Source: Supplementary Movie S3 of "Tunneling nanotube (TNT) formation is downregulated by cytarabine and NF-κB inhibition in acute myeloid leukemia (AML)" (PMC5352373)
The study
The authors look for tunneling nanotubes (TNTs), thin F-actin-containing membrane connections between cells that hover above the substrate, in patient leukemia cells and leukemia cell lines. They test what controls their number, how chemotherapy drugs affect them, and what they may carry.

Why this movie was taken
Leukemia cells grow in suspension and move during filming, so the authors also used SAOS-2, an adherent human osteosarcoma line known to form TNTs. This movie follows TNTs between live SAOS-2 cells. Green is WGA-Alexa 488, which stains the plasma membrane. Single fluorescence panel; the white arrows mark TNTs connecting cells, one longer and two shorter. Images every 10 s for 180 s in total (19 frames), 63x oil objective probably. Scale bar 10 µm. The caption names no drug; the methods describe SAOS-2 cells given 100 nM daunorubicin for 2 h before staining, so whether these cells were treated is unsure.

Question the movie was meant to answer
How do the marked thin connections between cells behave over three minutes, and do they differ from one another?

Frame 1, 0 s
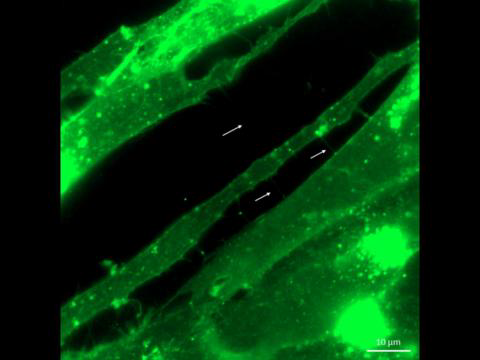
SAOS-2 osteosarcoma cells spread on the substrate and can link to neighbours by tunneling nanotubes, thin actin-supported membrane tubes that hang above the substrate. In other work these form either when a protrusion reaches a neighbour or when touching cells pull apart and draw out a tether, and some carry vesicles or organelles. WGA binds sialic acid and N-acetylglucosamine on surface glycoproteins, so it outlines membrane but cannot show whether a tube contains actin or is open at both ends. The movie asks whether such links hold, slide, stretch or break within three minutes.

At the start, a slender cell process lies between a cell on one side and a broad, flat cell on the other. Two marked strands, each roughly 4–5 µm long, cross the narrow gap to the flat cell; they are very faint, as expected for tubes with little membrane. A thicker, unmarked bridge nearby joins the same two cells. The longer marked connection should span the wide gap, but I cannot trace it here, probably because it is too dim or out of focus. Short free filopodia-like projections also fringe the cells. Bright puncta and large juxtanuclear masses are probably WGA already endocytosed, suggesting active membrane uptake. Drug treatment is uncertain.

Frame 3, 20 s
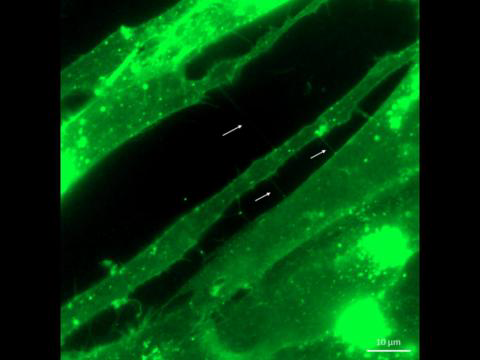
The long connection now shows itself as a taut, nearly straight strand running from the fringed edge of the neighbouring cell across the wide gap to the slender process. It spans roughly 17 µm, though its middle is barely traceable. It was probably there already. Growing that far in 20 s would need almost 1 µm/s, well above the usual speed of actin-driven filopodia, and other fine projections and the background brightened too, so a small focus or display change probably revealed it. This supports the earlier guess that it was dim or out of focus. A tube hanging above the substrate can easily lie in a different plane from the cell edges.

The two short tubes and the thicker bridge keep the same attachment points and stay straight, so these links hold over 20 s while the cells barely move. No swelling or punctum can be followed along any marked tube, so the frames give no evidence of cargo transport.

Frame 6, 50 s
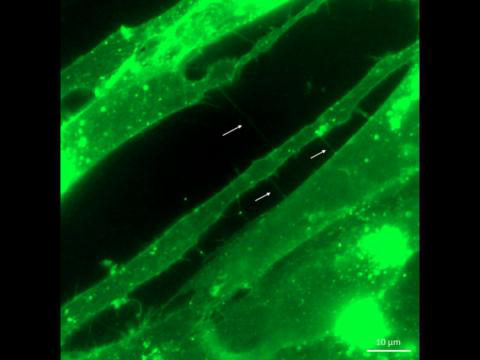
The long connection holds for another 30 s as a straight tether, and its whole span can now be followed from the fringed neighbour to the slender process. It is still about 17 µm long with the same two anchor points, so it is neither stretching nor sliding measurably. The faint stretch seen earlier most likely rose into focus. The strand appears gradually along its length rather than from an advancing tip, and fine projections elsewhere sharpen with it. Straightness suggests the tube is under tension, though the stain cannot show how much actin contributes.

Both short tubes and the thicker bridge also persist with unchanged attachments, so the links do not yet differ in stability. The cells stay active at their edges: beside the notch near the long tube's base, the membrane lobe seems to round up and bulge slightly inward, probably by local actin-driven protrusion. That remodelling does not visibly disturb the tube's anchor. No punctum travels along any link.

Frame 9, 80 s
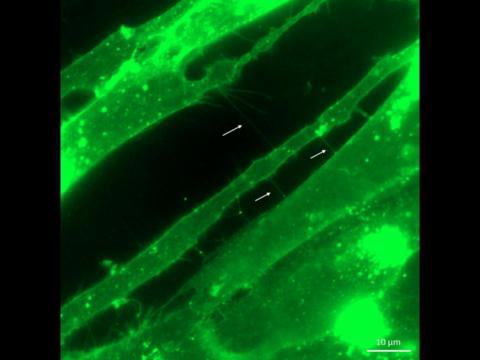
The three marked tubes again hold, and no difference in stability has emerged. The long tether still crosses the wide gap nearly straight, and both short tubes and the thicker bridge keep their attachments, so none shows clear stretching or sliding.

The neighbouring cell proves to bear more than one projection at the long tube's base: two fine, gently curved filaments, each about 10 µm long, now reach into the gap without visibly contacting the slender process. They become visible mostly in the last 10 s, which would need about 1 µm/s of growth. The cells keep the same brightness over those 10 s, so existing filopodia probably swung or sank into the focal plane rather than the whole view refocusing. Their curvature fits free-ended filaments, whereas the straight tether is probably held taut by both cells. One of them might later make contact, but none does here.

The neighbour's lobe has advanced about 1.5 µm across its notch since the start and now overhangs it like a hook, probably through local actin-driven protrusion. The tube's base beside it stays in place.

Between the slender process and the flat cell, small membrane beads sit on or beside faint unmarked threads. They stay put, so they give no evidence of transport.

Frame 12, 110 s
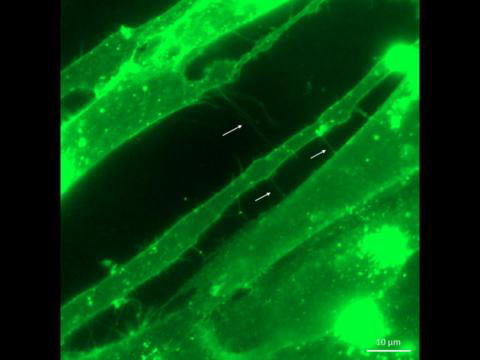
The neighbour's free filopodia sweep toward the slender process and toward the long tube while the marked tubes hold. The farther filament's outer end travels about 6 µm, roughly 0.2 µm/s, and stops about 3 µm short of the process. The nearer one folds down beside the tether: by 110 s its end lies little more than 1 µm away, and closer to the base the two can no longer be told apart. Fluid flow or thermal bending could move them, and filopodia of other cells also sweep and buckle as their actin core twists (PMC8960877). The mobility supports the earlier reading of these filaments as free-ended, whereas the long tether stays nearly straight, probably because both cells hold it. Contact between filament and tether is possible but cannot be shown in one focal plane.

Farther along the slender process, a dense, WGA-rich body about 8 µm wide comes into view. It begins as a diffuse glow at 80–90 s and shows a round outline by 110 s, having moved about 2 µm in the last 10 s. That is too fast for these adherent cells to crawl, so it is probably a loosely attached rounded cell or fragment drifting over the process; a rapidly expanding bleb is possible. The process keeps its outline, and the two short tubes and thicker bridge stay anchored, so the disturbance has not visibly pulled on them. No cargo movement can be followed.

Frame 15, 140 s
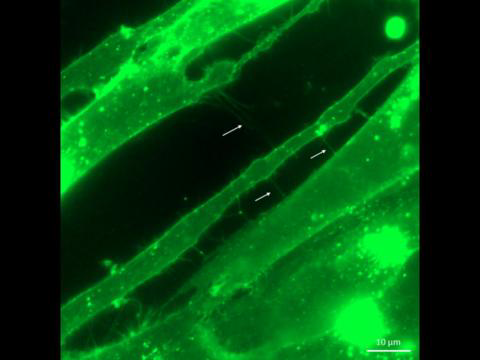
The long tube's path becomes uncertain as the neighbour's filopodia gather along its first half. At 120 s that half is thicker and brighter and ends in a small step midway, as expected if the nearer filament lies against the tether. At 130 s the strand still reaches the slender process but bows sideways by about 0.7 µm. At 140 s three filaments spread from the same base and lose themselves near mid-gap, while the far half is barely detectable. One of them could be the tether, either slack, out of focus or broken; the frames cannot yet decide. The far-reaching free filopodium disappears after 120 s, so swinging back or leaving the focal plane fits better than retraction.

The two short tubes and the thicker bridge keep their anchors through all this, so the long link is now the changeable one.

The dense, WGA-rich body is clearly a separate object. It lingers against the slender process, then drifts 4–5 µm away in the last 10 s and sits in the gap as a smooth sphere roughly 5 µm across. That rules out the expanding bleb I allowed earlier, and the 8 µm width was probably inflated by defocus glow. It is small for a whole SAOS-2 cell, so a shed cell fragment or apoptotic body is likelier, though the stain cannot tell. The process beneath it is continuous and intact.

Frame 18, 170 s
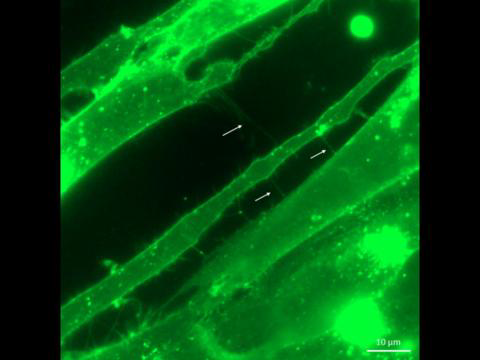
The long connection bends at 150–160 s, then appears straight again at 170 s. At 150 s its far half can be followed once more, but it meets the first half at an angle, so the strand is pulled or bowed 1–2 µm sideways near mid-gap; at 160 s the far half is very faint. At 170 s a faint, nearly straight strand about 17 µm long again reaches the slender process. Its fading at 140 s was therefore probably loss of focus, unless another filament has taken its place. The far end no longer follows its old path: near the process it lies almost 1 µm farther along than at 130 s, so its anchor has probably slid. Its length changes by less than about 0.5 µm and the cells do not move apart, so no stretching by cell separation is measurable.

Neighbouring filopodia crowd this strand. At 170 s the end of a free filament hangs beside its far half, curving toward the process without reaching it. Pulling or adhesion by such a filament could cause the bend, as could slackening of the tube itself.

Both short tubes and the thicker bridge keep their anchors, so the long link now differs from them in shape and position. No punctum travels along any of them.

The WGA-rich sphere moves about 8 µm along the open gap in uneven steps. Its apparent diameter rises and falls, probably as it bobs through focus, which fits passive drift of an unattached body.

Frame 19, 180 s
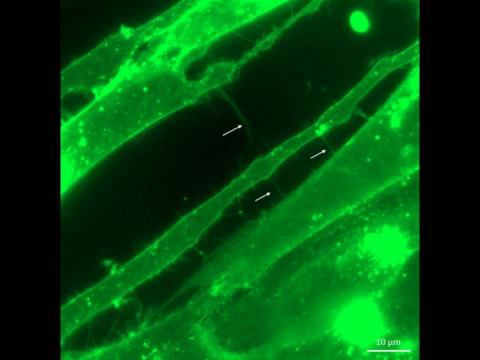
The long connection can no longer be followed from cell to cell, and it may have broken. A filament from the neighbour, about 15 µm long and far brighter than the tether was, now runs along the first half of the span, then curves away and ends about 2 µm short of the slender process. On the process a faint stub of a few µm remains, separated from the bright filament by roughly 1 µm in which the membrane signal drops to near background. The stub lies almost 2 µm from where the strand ran 10 s before, a jump that fits release of tension. A free end on one side and a stub on the other are what rupture would leave, and the authors' legend describes the long tube as stretched and then broken.

One caution remains: the curved free end was already there at 170 s beside an apparently unbroken strand, so it may be a neighbouring filopodium that hides the tube's path. The gap could also be a part out of focus, as at 140 s. With no later frame, breakage is the likelier reading but not proven.

Both short tubes and the thicker bridge end the three minutes on unchanged anchors. Their short spans probably leave them less room to flex. No cargo can be followed in any tube.

The drifting body now looks oval, so it is not a fixed sphere as I described; tumbling or deformation could explain this.

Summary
SAOS-2 cells stay linked by thin membrane tubes while their surfaces remodel. Tunneling nanotubes are known to be actin-supported, but WGA shows only their membrane, not actin or open ends. Two short tubes, about 4–5 µm long, and a thicker unmarked bridge join a slender process to a flat cell from 0 to 180 s on unchanged anchors. A longer tether, about 17 µm, links the process to the neighbour across the wide gap. It is untraceable at 0 s, faint at 20 s and straight from 50 to 110 s; its emergence accompanies brightening of the whole field, so it was probably revealed rather than formed. From 80 s the neighbour shows free, curved filopodia, and one folds down beside the tether by 110 s. The tether bows slightly at 130 s, dims at 140 s, is kinked at 150–160 s and looks straight but displaced at 170 s. At 180 s a bright filament with a free end and a separate stub on the process replace it, so it has probably broken. A WGA-rich body crosses the process near 110 s, separates by 140 s and drifts away. No cargo movement can be followed.

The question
The marked tubes do differ. The two short tubes remain straight and in place to within about 0.2 µm at every time point (compare 0, 110 and 180 s). The long tube holds for about two minutes, then bends, shifts its far attachment by almost 1 µm and at 180 s is no longer continuous. The authors' legend reads this as stretching followed by breakage. The frames support a loss of continuity, but not measurable lengthening: the cells do not move apart and the span changes by less than about 0.5 µm before 180 s. Breakage also rests on one last frame, where a filopodium may hide the path. In HEK293 cells, longer nanotubes carry higher membrane tension and those that soon break lengthen faster, about 1 versus 0.35 µm/min (PMC9551289), so a long link could be the more fragile one. One long and two short tubes, one focal plane and uncertain drug treatment cannot establish that length controls stability.

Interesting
First, the neighbour's free filopodia gather along the long tether (from about 100 s) before it bends and loses continuity. They might adhere to it and pull it sideways, or simply lie above it. I am fairly sure of the proximity and the bend but unsure of contact, and the free end seen already at 170 s could be a filopodium rather than a recoiling tube. Fast z-stacks with a live actin reporter, continued past 180 s, plus correlative electron microscopy, would test it.

Second, the WGA-rich body crosses the process without visibly disturbing its short tubes (110–140 s). It may be an apoptotic body or a large shed vesicle. I am fairly sure that it drifts, but unsure what it is. Annexin V, a DNA dye and a mitochondrial marker would help, with and without daunorubicin.

Third, the neighbour's lobe advances about 1.5 µm over a notch by 80 s and then stays hook-shaped. It could be a ruffle, perhaps closing to take up fluid as in macropinocytosis. The shape change is clear, but it stalls and uptake is a guess. Fluorescent dextran, a longer recording and inhibitors of Arp2/3 or PI3-kinase would distinguish fluid uptake from simple edge remodelling.

